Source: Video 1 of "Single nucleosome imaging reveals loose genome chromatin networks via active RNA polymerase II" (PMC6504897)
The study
The authors image histones in living cultured human cells to measure how chromatin moves locally across the nucleus, and ask how this relates to transcription by RNA polymerase II.

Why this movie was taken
It is the basic example of the imaging method, in a living interphase RPE-1 cell (human retinal pigment epithelial line) without inhibitor. The cell stably expresses histone H2B fused to HaloTag, labelled with a very low dose (80 pM) of the red-fluorescent TMR ligand so that only a small, random fraction of H2B carries dye. Signal is shown in grey: brighter means more TMR fluorescence. One panel, showing one nucleus. Oblique laser illumination (561 nm, 100x objective) lights a thin optical layer of the nucleus, continuously. 50 ms per frame, 100 frames, about 5 s. No clock or scale bar is printed; the analysis used 65 nm per pixel, but it is not certain that this applies to the movie file.

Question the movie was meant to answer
What does the sparsely labelled H2B signal look like in a living nucleus, and how do its position and brightness behave over a few seconds?

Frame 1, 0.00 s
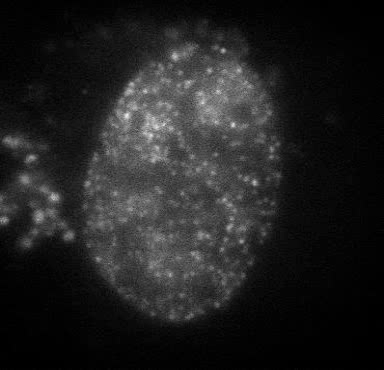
The system is the chromatin of a living interphase nucleus: DNA wrapped around histone octamers as nucleosomes, folded into irregular domains a few hundred nanometres across. H2B is a core histone that, in other human cells, stays in its nucleosome for hours, so over five seconds a dye on H2B should report the movement of the local chromatin fibre rather than histone exchange. Thermal agitation drives that movement, while neighbouring nucleosomes, crosslinking proteins and the nuclear envelope restrain it. The study asks whether the transcription machinery restrains it too; here, without inhibitor, the cell should show its ordinary behaviour.

The chromatin is decondensed inside a smooth oval nucleus, with no mitotic chromosomes. TMR-H2B appears as scattered dots, many probably single labelled nucleosomes, over a haze of crowded or out-of-focus molecules. Dots line much of the nuclear edge, where heterochromatin typically contacts the lamina, and the haze is denser in patches of the upper half. Dimmer areas may be nucleoli or chromatin-poor space, though sparse labelling and uneven illumination also could produce them. The larger blobs beside the nucleus are not chromatin; they are probably dye or autofluorescence in cytoplasmic vesicles such as lysosomes. One frame cannot yet show motion or bleaching.

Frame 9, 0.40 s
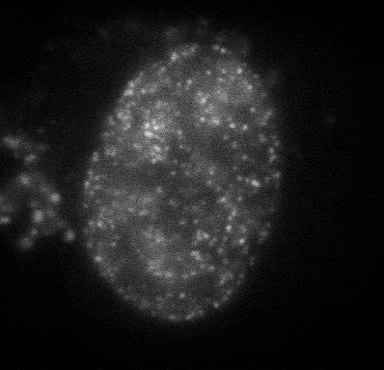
Chromatin is jiggling in place rather than flowing through the nucleus. Many TMR-H2B dots, including those along the lower edge, a bright one near the right side and a chain in the lower right, can be followed across 0.4 s and shift by no more than about their own width, with no shared direction. The nuclear outline holds still, so these small shifts are probably not whole-nucleus drift. This fits nucleosomes buffeted by thermal motion but tethered by their fibre and neighbours; freely diffusing H2B would cross micrometres in this time and blur out.

The haze, meanwhile, thins slightly and unevenly: nuclear signal falls by only about 7%, with rises and falls of several percent between frames. The cytoplasmic vesicles, which hold no chromatin, lose about a fifth, so continuous laser light is probably bleaching dye, rather than histones leaving chromatin. A bright dot near the upper left edge drops to less than half its contrast but stays faintly visible in place, while others become clearer beside the upper right patch. Bleaching of one of several dyes, blinking and movement through the thin lit layer could each contribute; single-step loss needs intensity traces.

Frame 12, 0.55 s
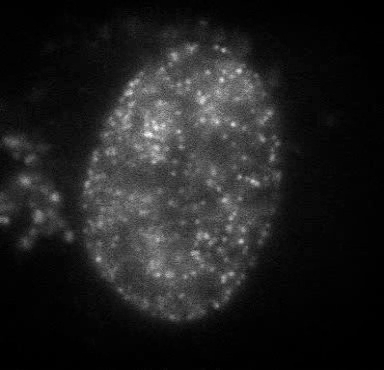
The chromatin keeps its arrangement while single fibres fluctuate locally. Over 0.15 s the dense patches, dim central band and nuclear rim hold position, and most TMR-H2B dots that stay visible shift by less than their own width. The bright dot near the right side sits at the end of a short row whose two fainter spots have been visible since the start, so the row is several labelled nucleosomes close together. The bright dot now lengthens along the row, probably because it too contains more than one label; relative motion of these, or a change in which dyes are emitting, could reveal them.

Brightness changes faster than position. Below the upper right patch, one dot fades over about 0.1 s while its close neighbour stays bright. Nearer the upper right edge, another dot is steady until 0.50 s and nearly gone by 0.55 s, as a different one brightens within the patch. Such independent changes argue against whole-nucleus focus drift. Bleaching could explain the losses, but the gain needs blinking or movement into the lit layer. The haze does not thin further; nucleus and cytoplasmic vesicles both brighten a little at 0.55 s, so that rise is shared illumination, not chromatin.

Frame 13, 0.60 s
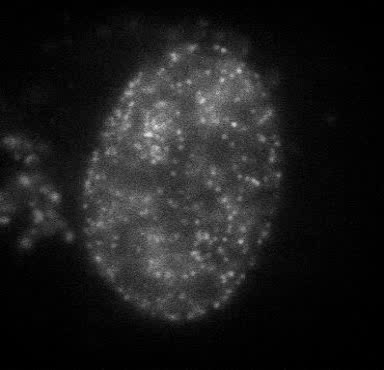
The chromatin fibres have barely moved in this single 50 ms step. The patches, rim and most surviving TMR-H2B dots stay in place, and the short row near the right side keeps its elongated shape, supporting closely spaced labelled nucleosomes on restrained chromatin. In similar single-nucleosome studies, typical displacement over 50 ms is only some tens of nanometres, about 40 nm for the constrained, nucleosome-like state in the same cell line (PMC13060598), well below the width of a blurred dot, so measuring it needs fitted dot centres rather than inspection by eye.

Individual dyes still change independently. On the lower margin of the upper right patch, one bright dot loses about a third of its contrast within this step, while the dots on either side hold theirs. Partial bleaching within the exposure, the start of a dark state or a move out of the lit layer could each do this. Its chromatin surroundings do not rearrange, so the loss gives no sign of nucleosome disassembly. The whole field dims by about a tenth, cytoplasmic vesicles included, undoing the rise just before; that is a change in illumination, not in chromatin.

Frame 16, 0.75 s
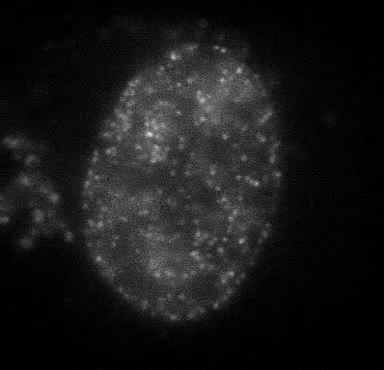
Chromatin stays confined while individual dyes on it switch off. Just below the upper right patch, the bright TMR-H2B dot that outlasted its neighbour holds its place through 0.65 s, looks somewhat dimmer at 0.70 s and is gone at 0.75 s. Loss that abrupt, without sideways travel, is what one fluorophore bleaching or entering a dark state would give; a dye failing partway through an exposure could also explain the intermediate frame. This favours a single labelled nucleosome there, though escape from the lit layer remains possible. Beside the upper left patch, another dot fades between 0.60 and 0.70 s while the two just below it persist.

The short row near the right side now resolves into more distinct spots on nearly the same line, strengthening the case for several labelled nucleosomes on restrained chromatin. The haze is dimmer at 0.75 s, but some cytoplasmic vesicles dim too, so chromatin need not have lost histones.

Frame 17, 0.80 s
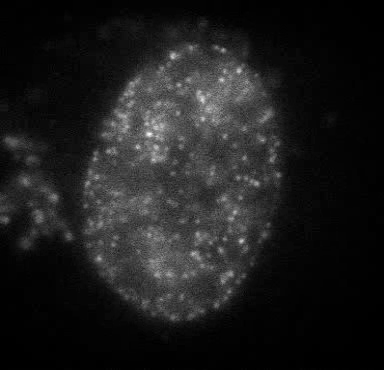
The chromatin stays locally confined over this 50 ms step. The upper patches and rim keep their arrangement, and most surviving TMR-H2B dots shift by much less than their own width. The short row near the right side still lies along its earlier line with its spots more clearly separated, as expected for labelled nucleosomes on restrained chromatin.

The haze is somewhat brighter again, so its dimming at 0.75 s was at least partly reversible and should not be counted as bleaching or histone loss. Fluctuating illumination or image compression is a likelier cause.

Single dots vary beyond that shared change. A dot at the lower left of the upper left patch brightens in place, while a faint one right of the nuclear centre disappears although the brighter signal just above it remains. Blinking or small movements through the lit layer could explain both; bleaching could explain only the loss. One step cannot distinguish these from noise.

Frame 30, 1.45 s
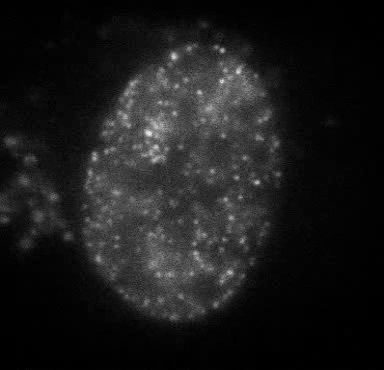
Chromatin remains locally confined while more of its dyes go dark. The upper patches and rim persist. Dots between those patches drift sideways by up to about two thirds of their own width, whereas several dots in the right half barely move, so the fibres fluctuate locally rather than the nucleus sliding as a whole.

In the short row near the right side, the two middle TMR-H2B spots persist past 1.10 s but are gone by 1.25 s, while the outer two hold their places. This further supports separate labelled nucleosomes. Earlier, the elongated spot in the upper right patch loses its lower part between 0.90 and 1.00 s, leaving one dot. Bleaching is probable in both cases, though dark states or escape from the lit layer remain possible.

Right of the nuclear centre, a faint dot gains contrast until it is distinct by about 1.10 s, and stays to 1.45 s. Its height above the local background rises by roughly half, so thinning haze alone does not explain it; a small axial movement toward the centre of the lit layer or dye recovery would.

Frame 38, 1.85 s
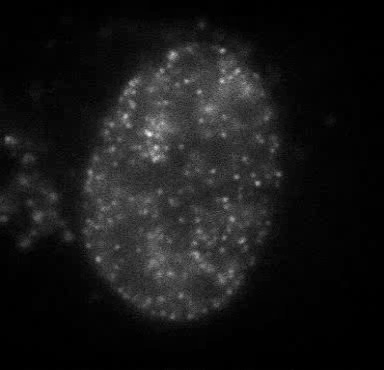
Chromatin stays confined across these 0.4 s, while the population of visible dyes on it slowly turns over. The upper patches and rim persist. Separated TMR-H2B dots, including the one between the upper patches and several right of the nuclear centre, remain within about their own width of their starting points, again without a shared direction.

Losses are scattered across the nucleus. A dot just right of the upper left patch is steady to 1.60 s and missing at 1.65 s; one toward the left side, below the dim central band, weakens sharply in the same step. At the top edge, one of a close pair vanishes between 1.70 and 1.80 s while its partner holds position. Close neighbours of each dot persist, so random bleaching or dark states fit better than a focus shift or chromatin rearrangement, though single nucleosomes could still leave the lit layer. The dyes therefore probably limit how long many nucleosomes can be followed; their disappearance does not report histone turnover.

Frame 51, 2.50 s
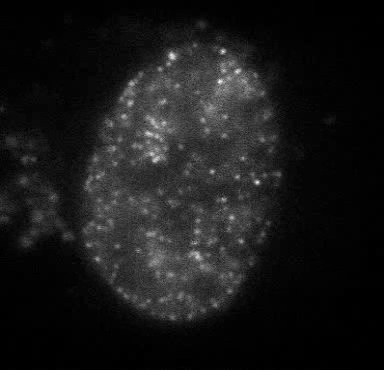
Chromatin remains tethered while dyes on neighbouring nucleosomes go dark at different moments. The dot between the upper patches, which had been followed since before 1.45 s, stays within about its own width through 2.30 s and is gone by 2.40 s. Its neighbour nearer the nuclear top persists to 2.40 s and is missing at 2.50 s. Staggered loss without visible travel again favours bleaching or dark states, although escape from the lit layer remains possible for either.

In the upper left patch, the brightest TMR-H2B spot dims between 2.30 and 2.40 s, and the surrounding signal resolves into short rows of dots on the same footprint. Fewer emitting dyes probably unmask nucleosomes that were already there, so this need not mean that chromatin is decompacting.

Just below the upper right patch, a faint signal becomes a distinct dot by 2.30 s and persists to 2.50 s. Bleaching of that dye cannot explain the gain; recovery from a dark state or a small axial movement of the fibre into the layer could.

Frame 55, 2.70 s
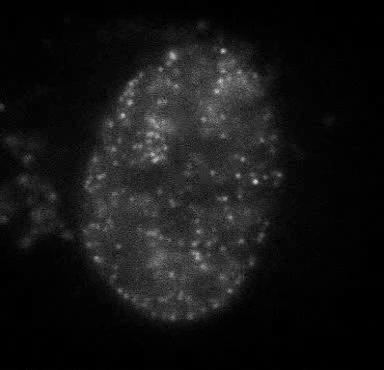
Chromatin remains confined, and neighbouring fibres show small independent excursions. The brightest TMR-H2B dot on the right, in the former short row, moves slightly inward between 2.50 and 2.60 s. The dot beside it on the inner side shifts a little the opposite way by 2.70 s. Each moves less than its own width, so local thermal motion on tethered fibres fits better than nuclear drift, though fitted centres would be needed to measure it.

A dot at the edge of the dim central band, just right of the upper left patch, holds its place through 2.55 s, is faint at 2.60 s and gone by 2.65 s, probably through bleaching or a dark state. At the inner margin of the upper right patch, a new dot becomes distinct by 2.55 s and persists to 2.70 s, below one already visible. Dye recovery or fibre movement into the lit layer could explain it. The dimmer haze at 2.70 s is too brief a change to count as bleaching.

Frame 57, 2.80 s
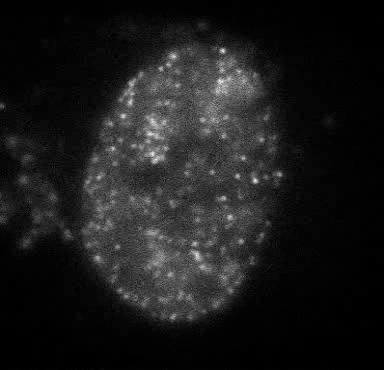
Chromatin remains tethered over this 0.1 s: the upper patches and rim keep their arrangement, and the bright dot of the former short row and several dots right of the nuclear centre stay within about their own width.

The dot that had newly become distinct at the inner margin of the upper right patch weakens at 2.75 s and no longer stands apart at 2.80 s, although the signal just above it persists. Its clear visibility lasted only about 0.2 s, which fits a dye recovering briefly from a dark state or a fibre fluctuating through the lit layer. The brighter surrounding haze may also help mask it. In the lower right chain, the dot above the brightest cluster is visible through 2.75 s and gone at 2.80 s, probably through bleaching or a dark state, since its neighbours barely move.

The whole field jumps by about a quarter at 2.80 s, nucleus and cytoplasmic vesicles alike, to well above its level before the dip at 2.70 s. This is a flash of illumination or exposure, not chromatin gaining histones.

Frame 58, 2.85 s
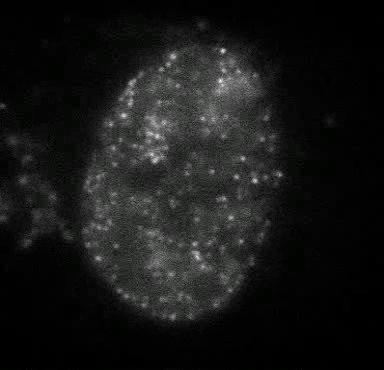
The chromatin stays in place over this 50 ms step, and nothing shows it reorganising. The upper patches, the rim, the bright dot of the former short row and the elongated cluster in the lower right chain all persist, with most distinct TMR-H2B dots moving much less than their own width. Such small displacements are expected for nucleosomes held by their fibre and neighbours.

The nuclear haze dims by about 15%, but so do the cytoplasmic vesicles. The field is only returning to its usual level after the bright frame before, so this is a change in illumination, not sudden bleaching or histone loss.

Just inside the left edge, a bright dot falls to about a third of its contrast and no longer stands out from the faint signals around it. That is far more than the shared dimming, so the change belongs to this nucleosome: its dye has probably bleached or gone dark, or its fibre has moved axially out of the lit layer. One step cannot tell which.

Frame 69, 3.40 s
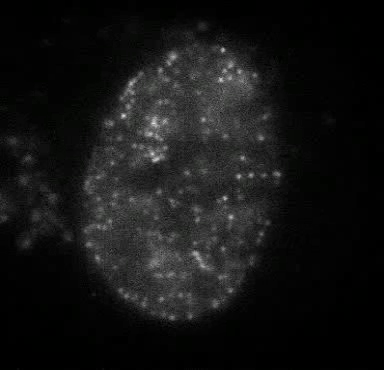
Chromatin stays tethered as dyes on closely spaced nucleosomes switch off at different times. In the former short row near the right side, the brightest TMR-H2B dot is still strong at 3.05 s, when a second dot becomes distinct just beside it, inward and slightly toward the nuclear top. Both are visible at 3.10 s, the original now weaker, and by 3.20 s only the newcomer remains, holding its place to 3.40 s. Because the two coexist, this is a handover between labelled molecules and not one nucleosome jumping; a tracker could easily confuse the two. Bleaching or a dark state fits the loss; dye recovery or entry into the lit layer fits the gain.

The lower right chain changes from a bright cluster into a thin line by 3.30 s. Fading of its brightest dyes, with small fibre movements, probably leaves several unresolved nucleosomes of similar brightness; it need not be one stretched fibre. Right of the nuclear centre, a long-lasting dot disappears between 3.10 and 3.20 s without travelling.

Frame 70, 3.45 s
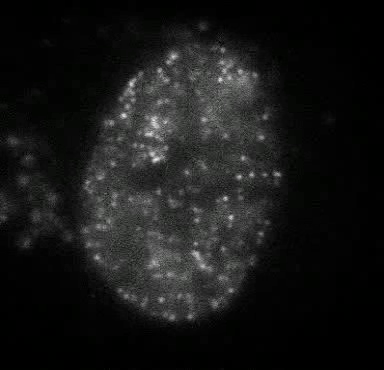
The chromatin remains tethered over this 50 ms step, with no visible rearrangement. The upper patches, the nuclear rim, the line of four TMR-H2B dots reaching the right edge and the thin line in the lower right chain all keep their places. Most distinct dots shift by much less than their own width, as expected for nucleosomes held by their fibre and neighbours.

The haze brightens across much of the nucleus. Bleaching cannot add signal, and histones could hardly load into chromatin everywhere within 50 ms, so this is probably another of the shared illumination or compression fluctuations seen earlier.

One dot runs against that trend: at the top right edge, a bright dot weakens clearly in place while its surroundings brighten. Its dye may be bleaching or entering a dark state partway through the exposure, or its fibre may be moving axially; a single step cannot tell which.

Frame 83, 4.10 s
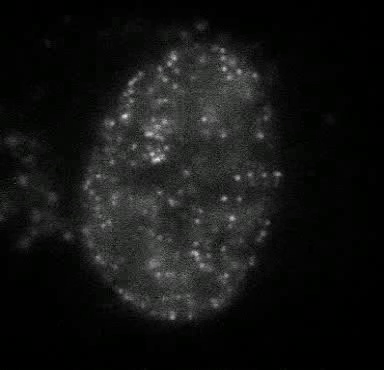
Chromatin keeps its dots tethered through these 0.65 s while its labelled nucleosomes drop in and out of view. The four TMR-H2B dots reaching the right edge hold their line, each staying within about its own width, and the upper left patch keeps its footprint. The dot just above that line is faint at 3.55 s and gone by 3.65 s. Another, beside the upper right patch, weakens after 3.55 s and is lost between 3.80 and 3.90 s, as bleaching, a dark state or axial escape would allow.

Gains occur too. Near the nuclear top, above the upper left patch, a faint dot brightens over about 0.4 s, is distinct by 3.80 s and stays in place to 4.10 s. Bleaching of its own dye cannot explain that. The rise is gradual and it was never wholly dark, so a fibre easing axially toward the centre of the lit layer fits better than one dye switching on.

The lower right chain now resolves mainly into two separate spots, supporting the earlier reading of several closely spaced nucleosomes, not one stretched fibre.

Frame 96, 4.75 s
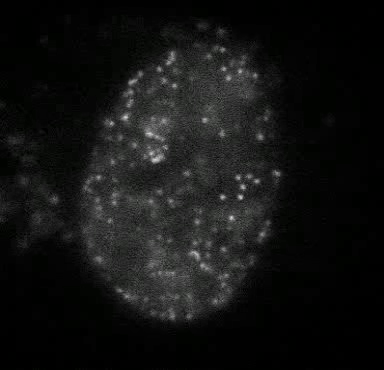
Chromatin stays tethered, but the group of TMR-H2B dots near the right edge changes composition. Four dots still lie in line at 4.20 s and 4.25 s. By 4.30 s the third has gone and a dot has appeared nearly two dot-widths away, inward and slightly lower, which then holds its place to 4.75 s. That gap is some fifteen times a typical 50 ms step in this nucleus, so one nucleosome jumping is unlikely. The newcomer also sits at the site where the brightest dot of the former row went dark near 3.1 s. That dye has probably recovered from a dark state, or its nucleosome has returned to the lit layer, as the third dot's dye went off; a different labelled nucleosome at the same site remains possible.

Just below, a new dot emerges at 4.30 s and is distinct by 4.40 s. Another, faint until 4.10 s, about doubles in brightness in place by 4.20 s and persists. Dye recovery or fibre movement into the lit layer could explain both.

Above the upper left patch, a close pair fades between 4.30 and 4.45 s, probably by bleaching or dark states. Most other dots and the rim barely move, so this turnover is local and does not indicate nucleus-wide reorganisation.

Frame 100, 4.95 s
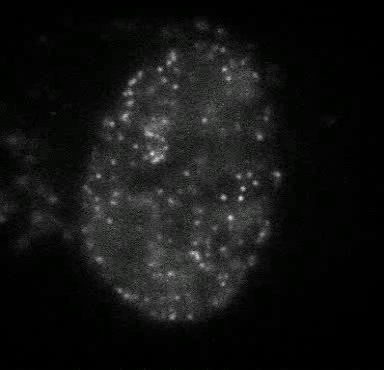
Chromatin ends the movie as it began, locally restrained while its labelled nucleosomes drop out of view one at a time. The six TMR-H2B dots grouped near the right edge keep their arrangement over these 0.2 s, each shifting by less than about its own width, and the patches and rim stay put. In the upper right patch, one dot is distinct through 4.85 s, weak at 4.90 s and gone at 4.95 s, while the two beside it persist. A dot right of the nuclear centre lasts to 4.90 s and is missing one frame later. Neither travels first, so bleaching or a dark state is probable, though axial escape remains possible.

Over five seconds, then, position is confined while brightness turns over dye by dye. That fits nucleosomes moving with tethered fibres, but this untreated cell alone cannot show whether transcription contributes to the restraint; that needs fitted tracks and a comparison with inhibited cells.

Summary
Chromatin in this interphase nucleus behaves as a tethered, thermally agitated polymer. H2B sits in nucleosomes on the DNA fibre and, in other human cells, exchanges over hours, so TMR-H2B dots should report fibre motion. Neighbouring nucleosomes, crosslinks and the envelope probably restrain that motion.

From 0 to 4.95 s the nuclear outline holds, and most dots that stay visible remain within about their own width, without shared direction. Nuclear signal falls by about a third across the whole movie, only about a tenth of it by 0.8 s, probably because TMR bleaches; cytoplasmic vesicles, which hold no chromatin, fade even more. Single dots stand out as the haze thins. Brief dips and flashes, as at 0.75, 2.70 and 2.80 s, change nucleus and vesicles by the same fraction and are illumination, not chromatin. Dots vanish one by one: one below the upper right patch by 0.75 s, two in the short row between 1.10 and 1.25 s, another in the upper right patch by 4.95 s. Others appear, as at 3.05 s beside a fading neighbour and after 4.2 s near the right edge. Dozens of sites stay lit throughout. Bleaching fits many losses; gains need dye recovery, fibre movement into the lit layer, or sometimes unmasking by thinner haze.

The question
Largely answered. Sparsely labelled H2B forms discrete dots over haze, along the rim and inside the nucleus, from the first frame and more clearly as the haze thins. Position is confined: dots along the lower edge occupy nearly the same sites at 0.00, 2.50 and 4.95 s. Fitted centres of bright dots move a median of about a tenth of a dot width per 50 ms, and their mean squared displacement grows only four- to fivefold from 0.05 to 1 s, where free diffusion would give twentyfold. If 65 nm per pixel applies, the median step is about 40 nm, including fitting error. Brightness falls overall and fluctuates dot by dot. Averaged over 42 dots aligned at their loss, the trace is flat, then falls to background within one or two frames, as expected for single dyes. This untreated cell alone cannot test transcription's role. In the study's movie of a cell treated with the polymerase inhibitor α-amanitin, dots tracked the same way spread about three times as far in squared displacement over 0.5 s, which suggests restraint, but that is one cell against one.

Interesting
1. The upper left patch keeps a dense cluster of dots to 4.95 s and fades only as fast as the nucleus overall, about a third, while the upper right patch loses about 40% and becomes haze with few dots. The left patch may be a compact chromatin domain lying in the lit layer. Confidence is low, since label density or illumination could differ. Super-resolution imaging with a DNA stain and an H3K9me3 marker would test this.

2. Dots at the nuclear edge keep their sites throughout, and fitted tracks there spread less over 0.5 s than interior ones, by roughly a third. Lamina contact may restrain this chromatin. The ranges overlap in this one cell, so confidence is moderate at best, and different dyes may occupy one site. Compare more cells, with and without lamin A/C or lamin B receptor depletion.

3. Near the right edge six dots are grouped by 4.95 s, but most of these sites were lit earlier. One dot is at a previously dark site after 4.25 s, one that was faint doubles in place, and one reappears at 4.30 s where the row's brightest dot went dark near 3.1 s. That return suggests reversible dark states, so not every abrupt loss is bleaching. Confidence is low to moderate, because a fibre could have left and re-entered the lit layer. Two-plane tracking would separate these; fixed cells would show blinking alone.

